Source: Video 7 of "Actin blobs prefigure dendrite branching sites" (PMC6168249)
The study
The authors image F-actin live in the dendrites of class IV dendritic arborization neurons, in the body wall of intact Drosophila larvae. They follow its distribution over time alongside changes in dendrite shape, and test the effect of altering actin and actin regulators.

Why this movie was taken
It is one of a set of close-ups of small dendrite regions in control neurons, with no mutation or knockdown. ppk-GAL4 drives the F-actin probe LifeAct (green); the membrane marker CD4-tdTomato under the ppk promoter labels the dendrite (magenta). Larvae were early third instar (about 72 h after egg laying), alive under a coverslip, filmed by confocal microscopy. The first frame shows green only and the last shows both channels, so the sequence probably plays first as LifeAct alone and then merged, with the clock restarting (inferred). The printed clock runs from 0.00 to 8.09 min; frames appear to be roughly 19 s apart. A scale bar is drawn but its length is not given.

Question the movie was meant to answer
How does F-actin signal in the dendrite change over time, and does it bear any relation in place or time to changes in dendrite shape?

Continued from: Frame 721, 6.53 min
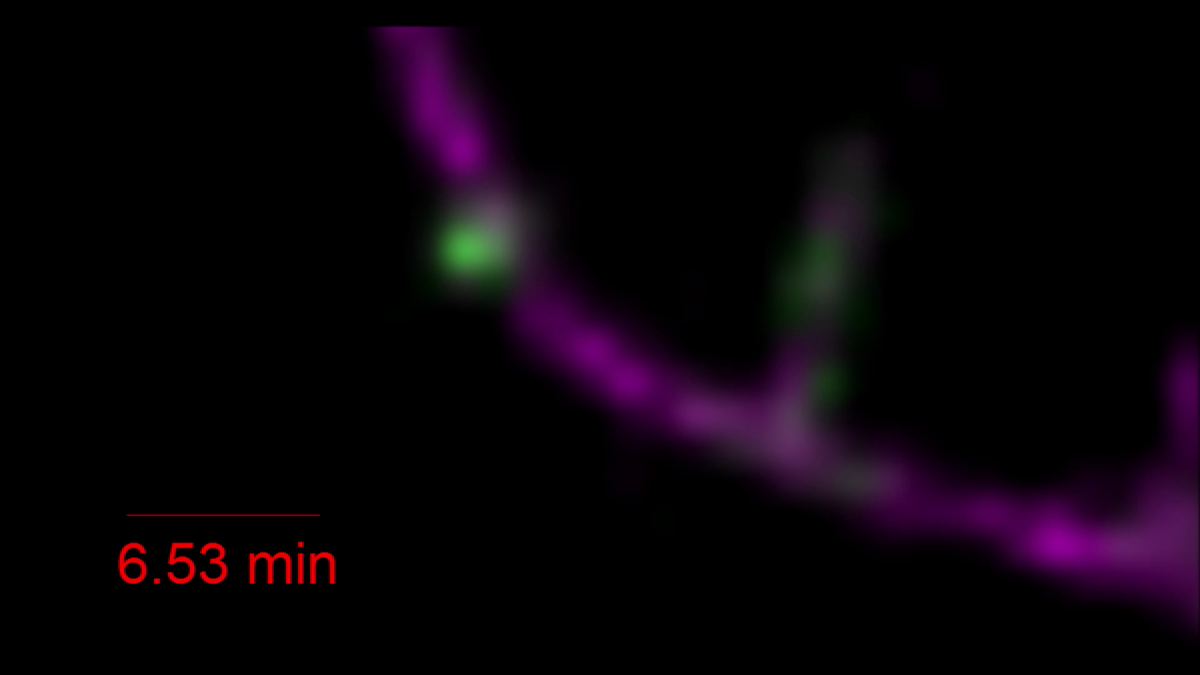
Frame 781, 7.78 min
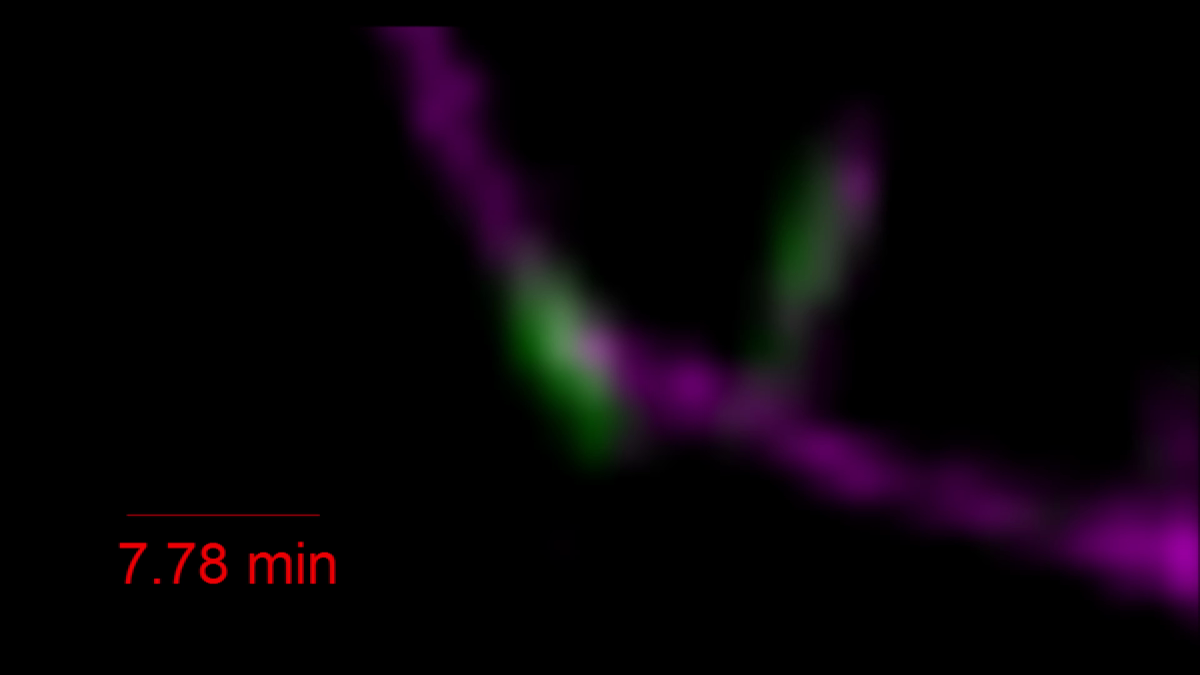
F-actin now projects off the parent dendrite's outer side, probably driving a new branch. The 6.53 min spot spreads back along the parent by 6.84 min, overlapping CD4-tdTomato, so it was not a lasting outgrowth. The pool then concentrates toward the junction at 7.15 min and rounds up at 7.47 min, spanning the parent's full width. By 7.78 min it has stopped travelling and LifeAct stretches past the bend as a rod, while the membrane-rich parent turns toward the junction beside it. Only a short, faint membrane stub borders the rod's outer end, as a thin, actin-filled protrusion might show, but channel offset could also separate the markers. LifeAct along this parent stretch rises by about a third from 7.15 to 7.78 min, so gathering and some assembly may both contribute. Arrival of a preformed pool before outgrowth matches about half of new branches described in younger class IV neurons (PMC12516318), though this does not prove cause.

The first side branch stops shortening after 6.53 min, while its F-actin shifts between clumps and strengthens along the shaft by 7.78 min. Renewed assembly may be stabilizing it. The second side branch loses nearly all LifeAct at its base by 7.47 min although its membrane remains, so disassembly is more likely than focus loss.

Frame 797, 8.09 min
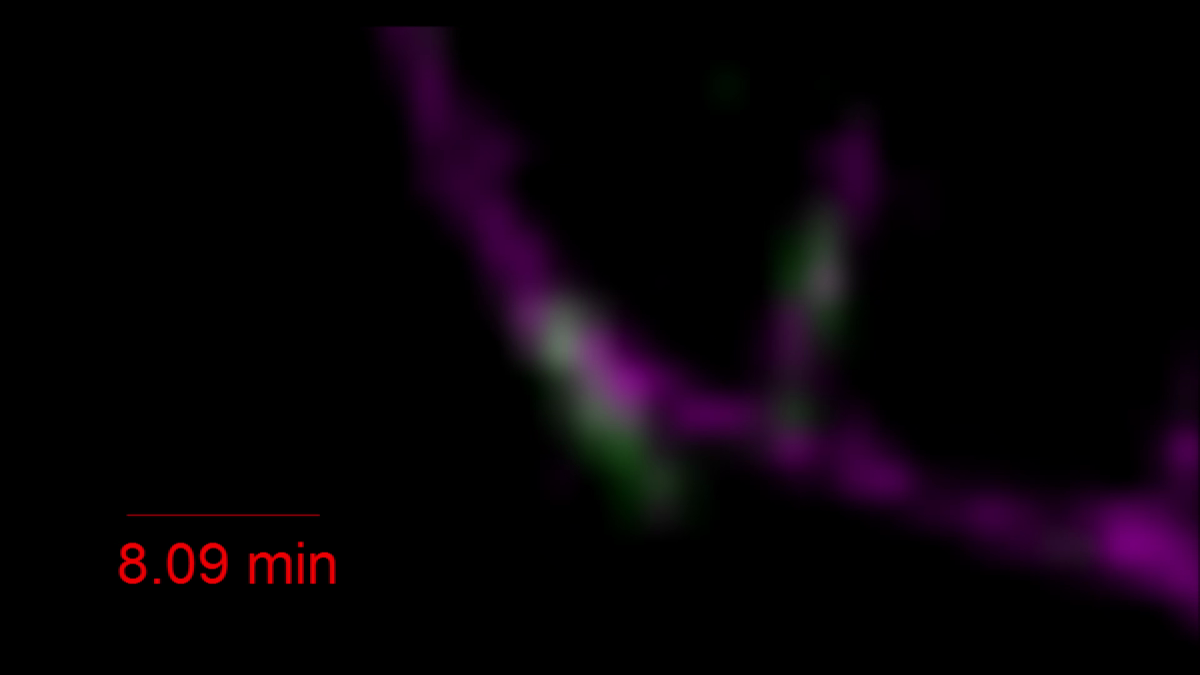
The F-actin projection lengthens on the parent dendrite's outer side and now looks like a short new branch. Its outer end stands clear of the parent beyond the bend, more than a third of a scale-bar length farther from the dense base than at 7.78 min. The base itself hardly moves and the rest of the arbor shifts only slightly, so the advance is growth, not arbor movement. CD4-tdTomato, a short stub beside the rod at 7.78 min, now follows LifeAct out to the tip, faint but continuous with the parent. Channel offset is therefore a weak explanation. LifeAct dims along the shaft and stays densest at the base, probably as filaments spread or thin in the growing protrusion. A faint membrane sleeve around an F-actin-rich base is also how a new branch looks in a companion control movie. Whether this one will be kept or withdrawn cannot be seen, because the sequence ends here.

In the first side branch, F-actin breaks into a mid-shaft patch and a faint spot at the foot while the membrane does not shorten, so the strengthening at 7.78 min was transient. Together, actin gathering preceded one outgrowth, but most fluctuations produced no branch.

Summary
Class IV neuron dendrites contain F-actin that reorganizes within tens of seconds inside a longer-lasting dendrite, probably through local assembly, disassembly and filament movement. At 0.00 min, F-actin is dense in the lower first side branch and sparse in the parent dendrite, which CD4-tdTomato shows to be continuous. The pool condenses toward the junction by 1.56 min, enters the parent by 2.18 min and loses about half its peak between 2.81 and 3.12 min. F-actin then repeatedly rebuilds and breaks up around the junction.

A separate parent patch, visible from 2.49 min, travels back and forth. It lies farthest from the junction at 4.67 min, moves toward it by 5.59 min, draws away to a round spot by 6.53 min, and returns by 7.47 min, when it rounds up and stops. By 7.78 min, F-actin extends from it off the parent's outer side, and by 8.09 min this projection has lengthened into a probable short new branch with faint membrane to its tip. Meanwhile, the first side branch appears to shorten by about a fifth between 5.28 and 6.53 min, then holds its length.

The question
The movie answers this partly. F-actin clearly forms pools that shift, split, dissolve and rebuild: in the merged replay, 0.62, 3.74 and 8.09 min show very different distributions. One outgrowth is related in place and time: the pool gathers at 7.15–7.47 min, and the projection emerges there at 7.78 min and grows by 8.09 min. CD4-tdTomato is faint along it but continuous with the parent, so a branch is very likely, though the sequence ends before showing whether it lasts. Most earlier accumulations, including the junction pool at 2.18 min, produced no branch, so gathering is not sufficient. Side-branch shortening overlaps loss of its dense basal pool, without a clear order. One association without perturbation cannot establish cause.

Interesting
1. F-actin pools move in both directions: from the side branch into the parent by 2.18 min, and back and forth along the parent later. Bidirectional F-actin pools that pause before outgrowth are known in these neurons (PMC12516318). Relocation is fairly certain here, but transport versus turnover is not. Photoconverting actin in one pool would show whether the same molecules move.

2. The parent patch's densest part reaches nearly the same distance from the junction at 5.59 min and at 7.47 min, but projects only the second time, after rounding up and stopping. Position alone is therefore not enough; compaction, pausing or a local regulator might license outgrowth. This is speculative from one event. Tracking many pools with Arp2/3 or Spire reporters, then depleting each, would test it.

3. The side branch stops shortening by 6.53 min, before F-actin strengthens along its shaft by 7.78 min. Renewed actin might stabilize a retracting branch, though it came after shortening stopped and dimmed by 8.09 min. Confidence is low because the tip could have tilted out of focus. Faster volumetric imaging, with local actin disruption during retraction, would test this.

